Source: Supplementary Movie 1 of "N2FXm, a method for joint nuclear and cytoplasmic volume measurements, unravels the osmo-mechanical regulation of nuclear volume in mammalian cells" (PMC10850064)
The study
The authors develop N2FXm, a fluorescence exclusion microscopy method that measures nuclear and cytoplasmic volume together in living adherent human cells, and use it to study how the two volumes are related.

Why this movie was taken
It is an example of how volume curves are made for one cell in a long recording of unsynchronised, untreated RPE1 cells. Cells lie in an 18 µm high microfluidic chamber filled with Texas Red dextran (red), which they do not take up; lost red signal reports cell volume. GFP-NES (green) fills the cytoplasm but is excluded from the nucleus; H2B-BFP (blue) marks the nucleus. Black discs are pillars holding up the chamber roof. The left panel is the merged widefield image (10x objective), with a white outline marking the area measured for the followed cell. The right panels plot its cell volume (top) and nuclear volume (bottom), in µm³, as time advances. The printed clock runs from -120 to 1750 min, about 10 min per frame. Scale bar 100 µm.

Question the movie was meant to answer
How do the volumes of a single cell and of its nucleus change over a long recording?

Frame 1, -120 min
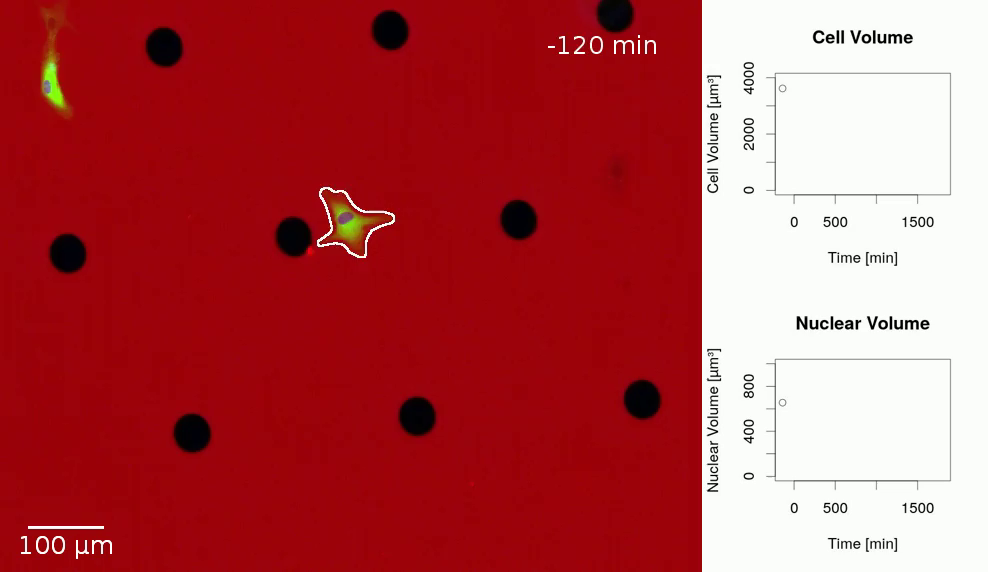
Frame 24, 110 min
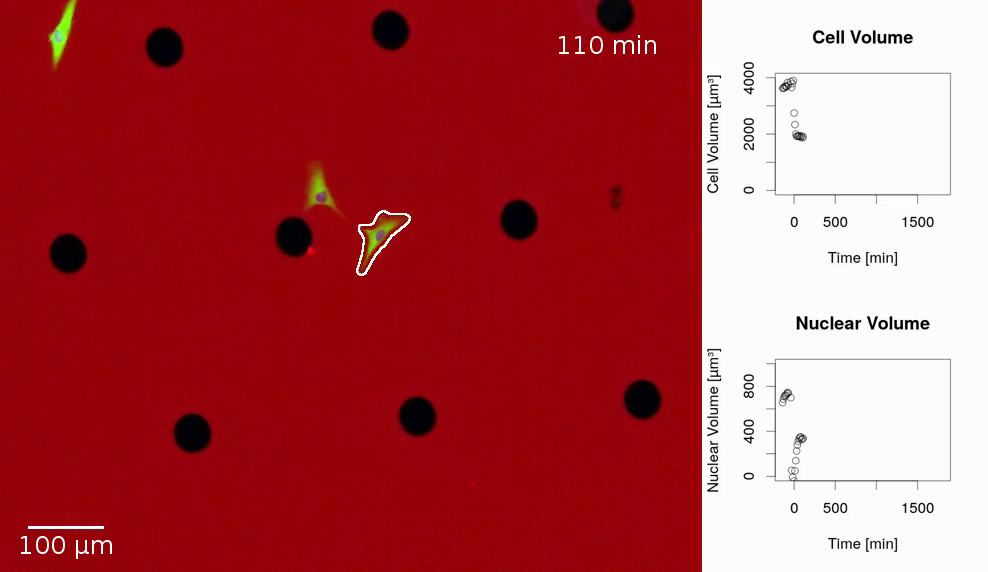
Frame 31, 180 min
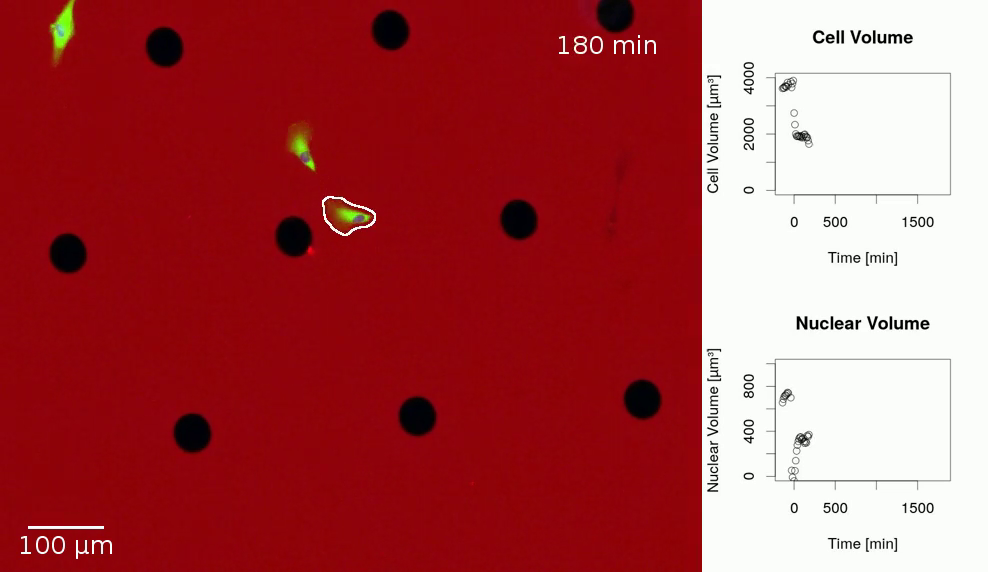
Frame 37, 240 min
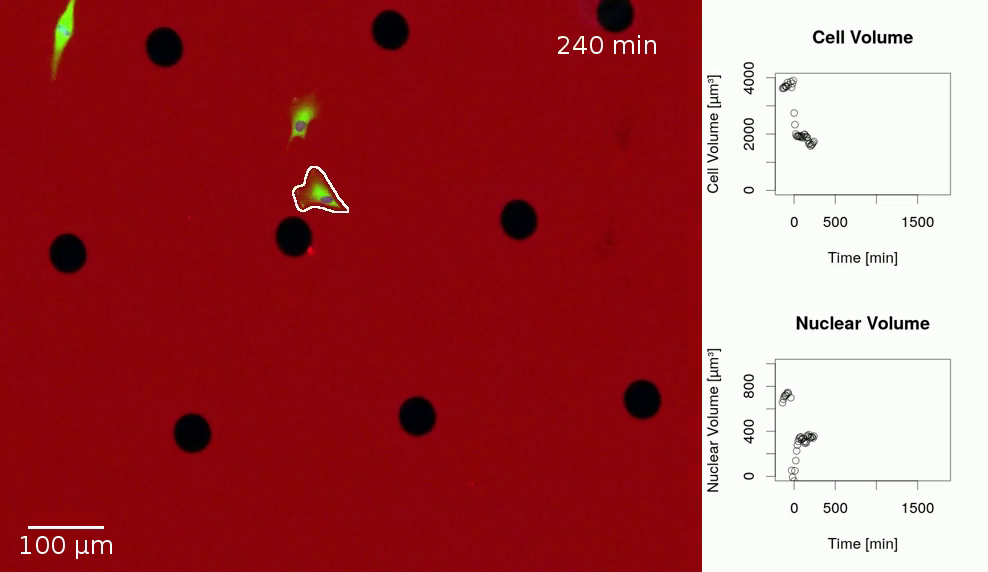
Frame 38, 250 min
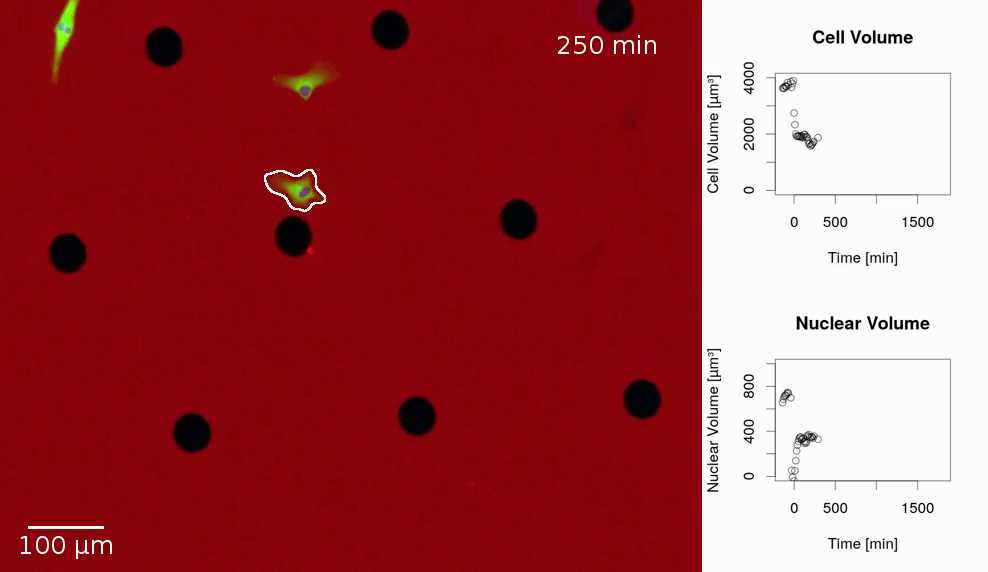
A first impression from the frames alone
The nucleus shrinks less than the cell from one generation to the next. Seen: the mother enters mitosis at about 3,900 µm³ with a 740 µm³ nucleus, and her daughter at about 2,750 with 660. The cell is about 29% smaller but the nucleus only about 11% smaller. The flat phases after birth show the same direction: about 1,900 with 340-360, then about 1,250 with 255-280. Smaller cells in this lineage therefore carry a proportionally larger nucleus, about 22% against 18-19%. Inference: nuclear volume may include a part that does not scale with cell size, such as chromatin and its counterions, added to the osmotically scaling part. Two generations of one lineage cannot separate this from drift in calibration or under-measured thin edges.

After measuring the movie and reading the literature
Nucleus may shrink slightly less than its cell
In the one lineage followed (two divisions), the plotted nuclear volume falls somewhat less than cell volume between generations at most but not all matched ages; the gap is within the range over which the ratio wanders during one cell's life, and nuclear size in the images supports it after birth but contradicts it at mitosis.

This is one lineage with two successive comparisons, and the test that would settle it, matched-stage volumes over many lineages or a change of ploidy, cannot be run on this movie. Within those limits I read every plotted point and compared the generations at equal stages.

At mitotic entry the daughter's cell is 28% smaller than her mother's and her nucleus 15% smaller, a 1.18-fold higher nucleus:cell ratio. The quoted 11% used single peak points, and the plot skips 20-30 min before each nuclear breakdown.

After birth the result depends on age. The reader set a young daughter beside an older granddaughter. At 40-100 min and again at 150-235 min the ratios are equal (1.01-fold and 0.99-fold); at 290-540 min the granddaughter's is 1.13-fold higher. The nucleus falls less than the cell in 8 of 11 age bins, with a mean exponent of 0.80. These results go against calling the effect absent.

But the ratio also wanders within one life. The daughter's runs from about 0.17 to 0.25, with a step near 800 min and a late rise before mitosis. Among her own separate windows, 13% of pairs differ as much as the gap at entry and 33% as much as the late post-birth gap, though these pairs mix cycle stages.

The images disagree with each other. At entry, three area measurements put the daughter's nucleus at 0.62-0.78 of her mother's, less than even proportional shrinkage predicts (about 0.81). After birth the main area ratios are 0.81-0.86, above the proportional value of about 0.76 and so leaning towards the reader. Nuclear height is not seen, and the video is compressed and taken at 10x. The cell's shrinkage at entry holds in the raw red signal (0.71 against 0.73), so calibration drift is unlikely there.

The mechanism, a fixed part from chromatin and its counterions, is untested. The daughter's N-V line has a negative intercept over the whole cycle but a weak positive one before 790 min, and re-expansion and DNA doubling confound both.

The source paper reports a non-constant ratio and different growth laws, plots nuclear growth speed against cytoplasmic volume and cites the counterion idea; it does not compare generations. Larger cells having relatively smaller nuclei is established. I judge this more likely ordinary wander in one lineage (55%) than real sublinear scaling (35%), and the trend itself would not be new.

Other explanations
1. Real sublinear scaling of nucleus with cell in this lineage, from any cause. About 35%. For: direction at entry and late after birth, 8 of 11 bins, post-birth nuclear areas; in the authors' data nuclear growth speed is described as uncorrelated with cytoplasmic volume, which would favour larger ratios in smaller cells. Against: equal ratios at 40-100 and 150-235 min; nuclear area at entry; one lineage.

2. A fixed part from chromatin and its counterions. About 8%, included in rival 1. Untested: no ploidy change. The theory without metabolites predicts N/V falling during growth. Here N/V rises after birth, and the daughter's whole-cycle N-V line has intercept -127 (r 0.87), but re-expansion after mitosis and DNA doubling confound both. Over 40-790 min alone the intercept is +152 with weak r 0.31, which leans the reader's way.

3. Nuclear measurement error (GFP exclusion or calibration varying with cell shape, or the bright neighbour). About 8% as main cause. For: N moves without area; a reviewer raised nuclear GFP leakage. Against: calibration per cell and time point; bead and confocal validation.

4. Cell-volume calibration drift. About 2%. Displayed red background falls 156 to ~122, then recovers to 138, with pillars near 0, but calibration uses both levels at every time point, and raw red gives nearly the same cell ratio at entry. After birth my red ratios are noisy (0.78 and 0.64 v 0.67 and 0.66 plotted); the 0.78 does not match.

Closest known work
Nearest: PMC8327945 (passages opened): N:C ratio falls with cell size within and across species, with mammalian fibroblasts and osteoblastic cells among the data. Same direction as claimed; it is a meta-analysis, not a live lineage. What is left as new is only one live human lineage across two divisions.

PMC10266764 (passages opened): theory in which chromatin counterions do not scale with growth, so N/C would fall as cells grow unless metabolites dilute the effect. The reader's mechanism, already published and cited by the source paper.

PMC6899009 (passages opened): fission yeast with aberrant N/C ratios correct them, generally within one cycle; nuclear and cellular growth not directly coupled. Similar live tracking; different organism, deviations from asymmetric division.

Not opened, search openings only: PMC9410708 (osmotic model in fission yeast, says N/C is not determined by DNA amount), PMC8798040 and PMC6095894, on mammalian single-cell volume growth and size control.

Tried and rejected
- Super-Gaussian fits to the granddaughter's nucleus locked onto the outline (peak 140-256, large errors); half-maximum areas used instead.
- A second area method for the granddaughter gives 87, 108 and 103 µm² at 40-100, 100-235 and 290-460 min, against 119, 107 and 118 for the daughter at about the same ages: ratios ~0.73, ~1.0 and ~0.87. Two of three favour the nucleus shrinking less. The first rests on 2 daughter points, and the last track position fell off the nucleus's path by little I could check, so I give it low weight.
- Absolute volume from displayed red: 1.2-1.7 times plotted values; ratios only.
- Integrated blue as DNA: did not double over the daughter's cycle (11,458 to 13,034).
- Sister lineage as a replicate: nuclear area tracked (115 to 144 µm²), but no reliable cell volume.
- First thumbnail sheet failed; redone in a check.
- My first draft said proportionality lies within the scatter throughout; a check shows this is wrong for entry and 290-540 min, so it was withdrawn.

